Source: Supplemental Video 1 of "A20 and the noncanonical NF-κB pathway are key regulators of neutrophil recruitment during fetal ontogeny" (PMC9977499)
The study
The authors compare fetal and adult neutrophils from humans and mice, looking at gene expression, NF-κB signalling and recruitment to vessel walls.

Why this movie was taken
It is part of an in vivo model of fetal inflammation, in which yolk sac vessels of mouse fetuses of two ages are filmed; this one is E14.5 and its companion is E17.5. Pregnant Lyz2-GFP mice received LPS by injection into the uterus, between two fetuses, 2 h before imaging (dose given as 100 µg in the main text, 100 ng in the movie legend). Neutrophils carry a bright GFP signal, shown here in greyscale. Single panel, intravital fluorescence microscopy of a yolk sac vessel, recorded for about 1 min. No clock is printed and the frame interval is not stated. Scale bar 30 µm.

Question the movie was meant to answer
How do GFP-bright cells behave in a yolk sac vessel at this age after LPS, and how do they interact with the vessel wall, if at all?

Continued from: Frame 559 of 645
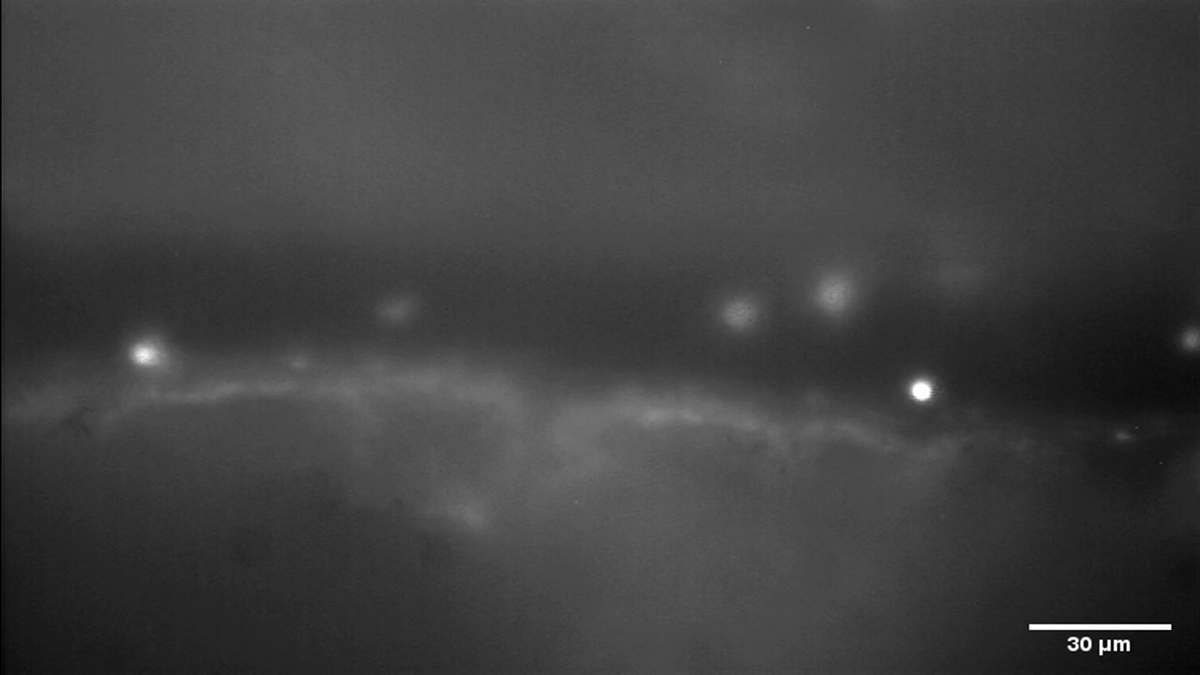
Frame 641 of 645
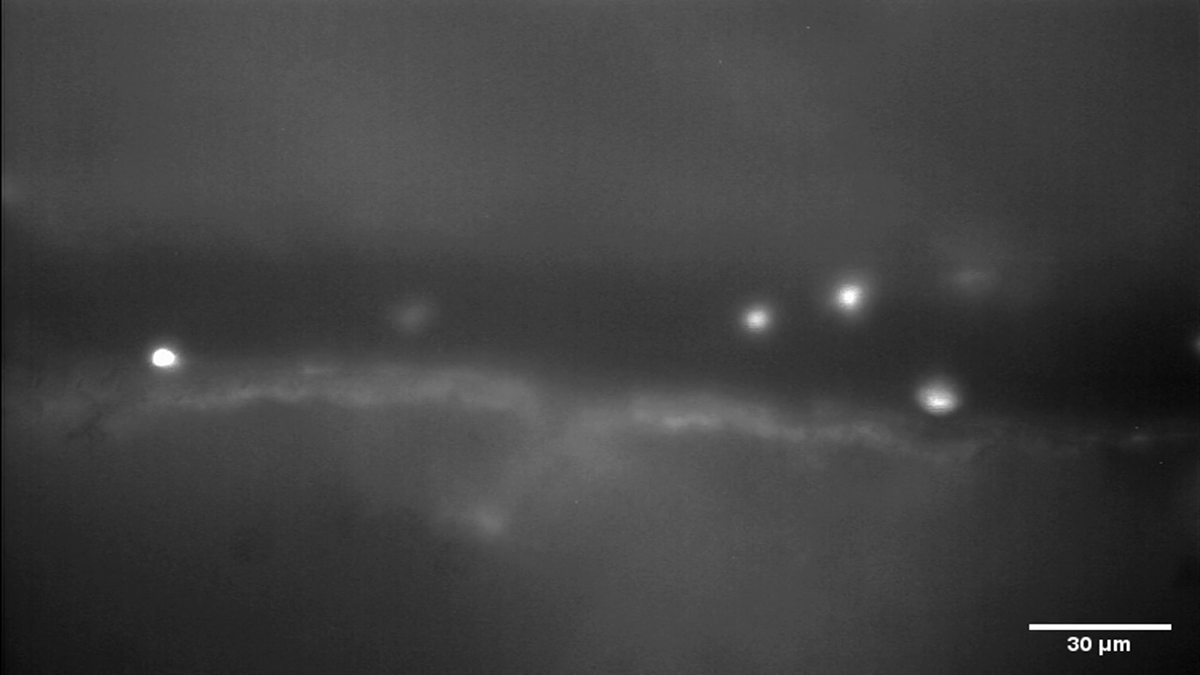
The vessel wall keeps its neutrophil candidates firmly attached through this last stretch, about 8 s if timing is even, with no new capture, detachment or emigration visible. Blood still brings labelled cells: faint streaks cross at frames 605–611 and 629–633, at roughly 430 µm/s, and none stops. The held cells move about 3.5 µm along the vessel, but the wall and side branch move equally, and spacings between them change by less than about 1 µm. The newly caught cell stays 20–21 µm from the older lumen cell, arrested for about 16 s since it settled. That fits stable integrin bonds, though it remains short of the 30 s criterion.

The large wall cell broadens whenever the two lumen cells sharpen, then tightens as they blur, several times over. Such reversible, opposite changes mean tissue motion through focus, not spreading.

Over roughly a minute, then, E14.5 cells can adhere under flow, and one was apparently caught after slow movement, while almost all visible travellers passed by. Without an untreated vessel, the movie cannot attribute this adhesion to LPS, nor show whether neutrophil or endothelium limits capture.

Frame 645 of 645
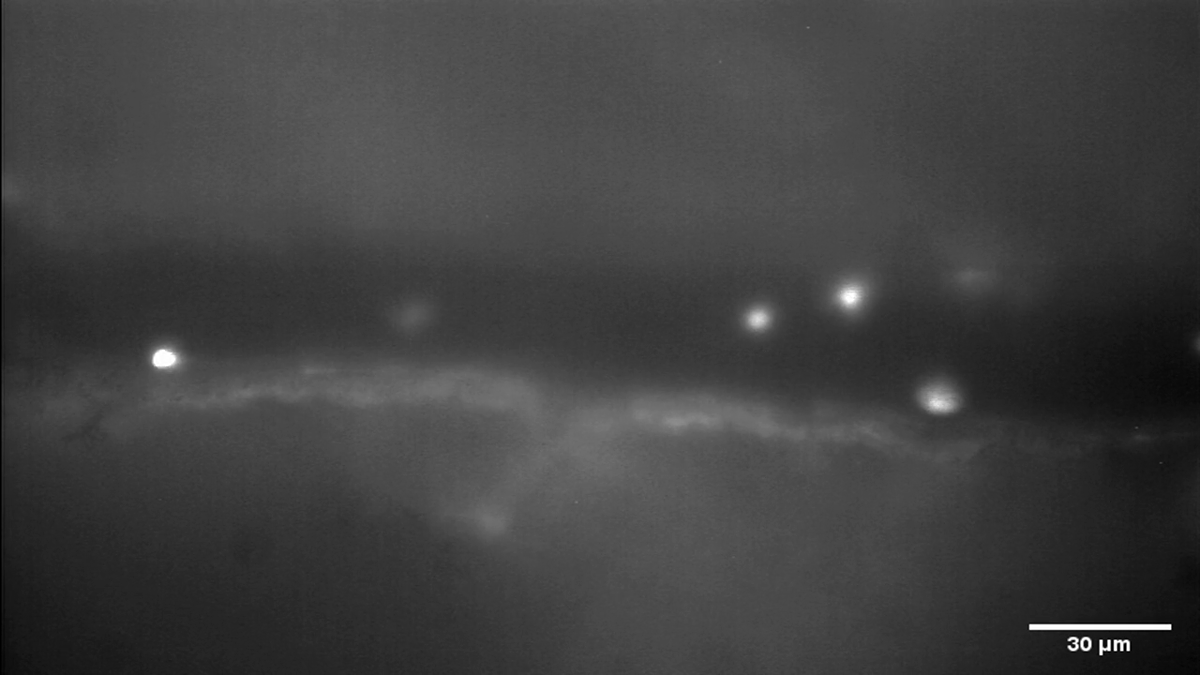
The vessel wall keeps all its neutrophil candidates attached to the end, and nothing visibly changes in this last interval, about 0.4 s if timing is even. Each cell shifts less than about 0.5 µm together with the wall. The late-caught cell stays about 20 µm from its older lumen neighbour, and no labelled cell is seen passing, so capture is not tested again.

The older cells have therefore held for about a minute, well past the 30 s adhesion criterion, whereas the late arrival has been followed for only about 17 s after settling. All remain rounded, without visible polarizing or crawling. In adult venules, spreading and crawling usually develop over minutes after integrin arrest, so their absence here does not show that fetal neutrophils are defective. Whether these cells would later crawl out, or let go, lies beyond this recording.

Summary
Yolk sac endothelium can catch leukocytes from fetal blood. In adult venules this proceeds from selectin tethering and rolling to integrin arrest. Two hours after LPS, three compact GFP-bright cells, probably neutrophils, were already held at the wall in frame 1. They stayed there to frame 645, about a minute if timing is even, moving only with the tissue.

Blood kept flowing throughout: about twenty labelled cells crossed at roughly 110–620 µm/s, all in one direction (for example frames 9–13, 197–227, 247–255, 339–363 and 531–543), without visible capture. One cell was stopped between frames 417 and 419, while the next cell in file passed it. It slowed from about 14 to 2 µm/s, settled about 20 µm from an older held cell near frame 457, and was still there at the end, about 17 s later. This fits brief rolling followed by integrin arrest, although neither molecule was observed. Changes in cell size matched shifts in focus, and no crawling, detachment or emigration was seen.

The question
The movie answers this partly. At E14.5 after LPS, GFP-bright cells either pass quickly or stay attached to the wall under flow. Frames 1, 233, 349 and 645 show stable attachment, with flow visible from frame 9. Frames 415–457 show one apparent capture, with a slow phase of about 3.5 s before arrest, against about twenty passages; sustained rolling, crawling and emigration were not seen. Adhesion is therefore possible but sparse in this vessel. Earlier work found that rolling and adhesion in mouse yolk sac vessels are strongly reduced at early gestational ages and rise through gestation (reviewed in PMC5078115). The companion E17.5 vessel agrees in direction, with more labelled cells at its wall and some travelling along it at tens of µm/s, but it is about twice as wide and only one vessel per age is shown.

The movie cannot show that LPS caused the adhesion, because there is no untreated vessel, and surgery alone causes some rolling and adhesion in this preparation (PMC7858264). Cell identity rests on Lyz2-GFP, which monocytes and macrophages can also express.

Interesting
1. The captured cell was stopped within about 0.2 s, then braked smoothly over about 12 µm (frames 419–457), near another held at similar depth. This could mean a strong tether followed by rapid integrin activation on a locally receptive endothelial patch. Confidence is low, with one event. Test by mapping many capture sites, staining P- and E-selectin and ICAM-1, and blocking selectins or β2 integrins.

2. One traveller slowed to about 120 µm/s beside the opposite wall while another cell moved at about 300 µm/s, then sped to about 310 µm/s as it left the wall (frames 531–541). Slow near-wall flow, or brief weak contact, may set how long a fetal neutrophil can sample endothelium. Confidence is moderate for the speed difference, low for any link to capture. Test with tracer beads, z-stacks and timestamps.

3. Small, sometimes elongated labelled cells line the opposite wall (frame 233). They could be perivascular macrophages, which might supply chemokines, or flattened neutrophils. Confidence is low. Test with Ly6G and F4/80 labelling, a plasma dye and z-stacks, then macrophage depletion.

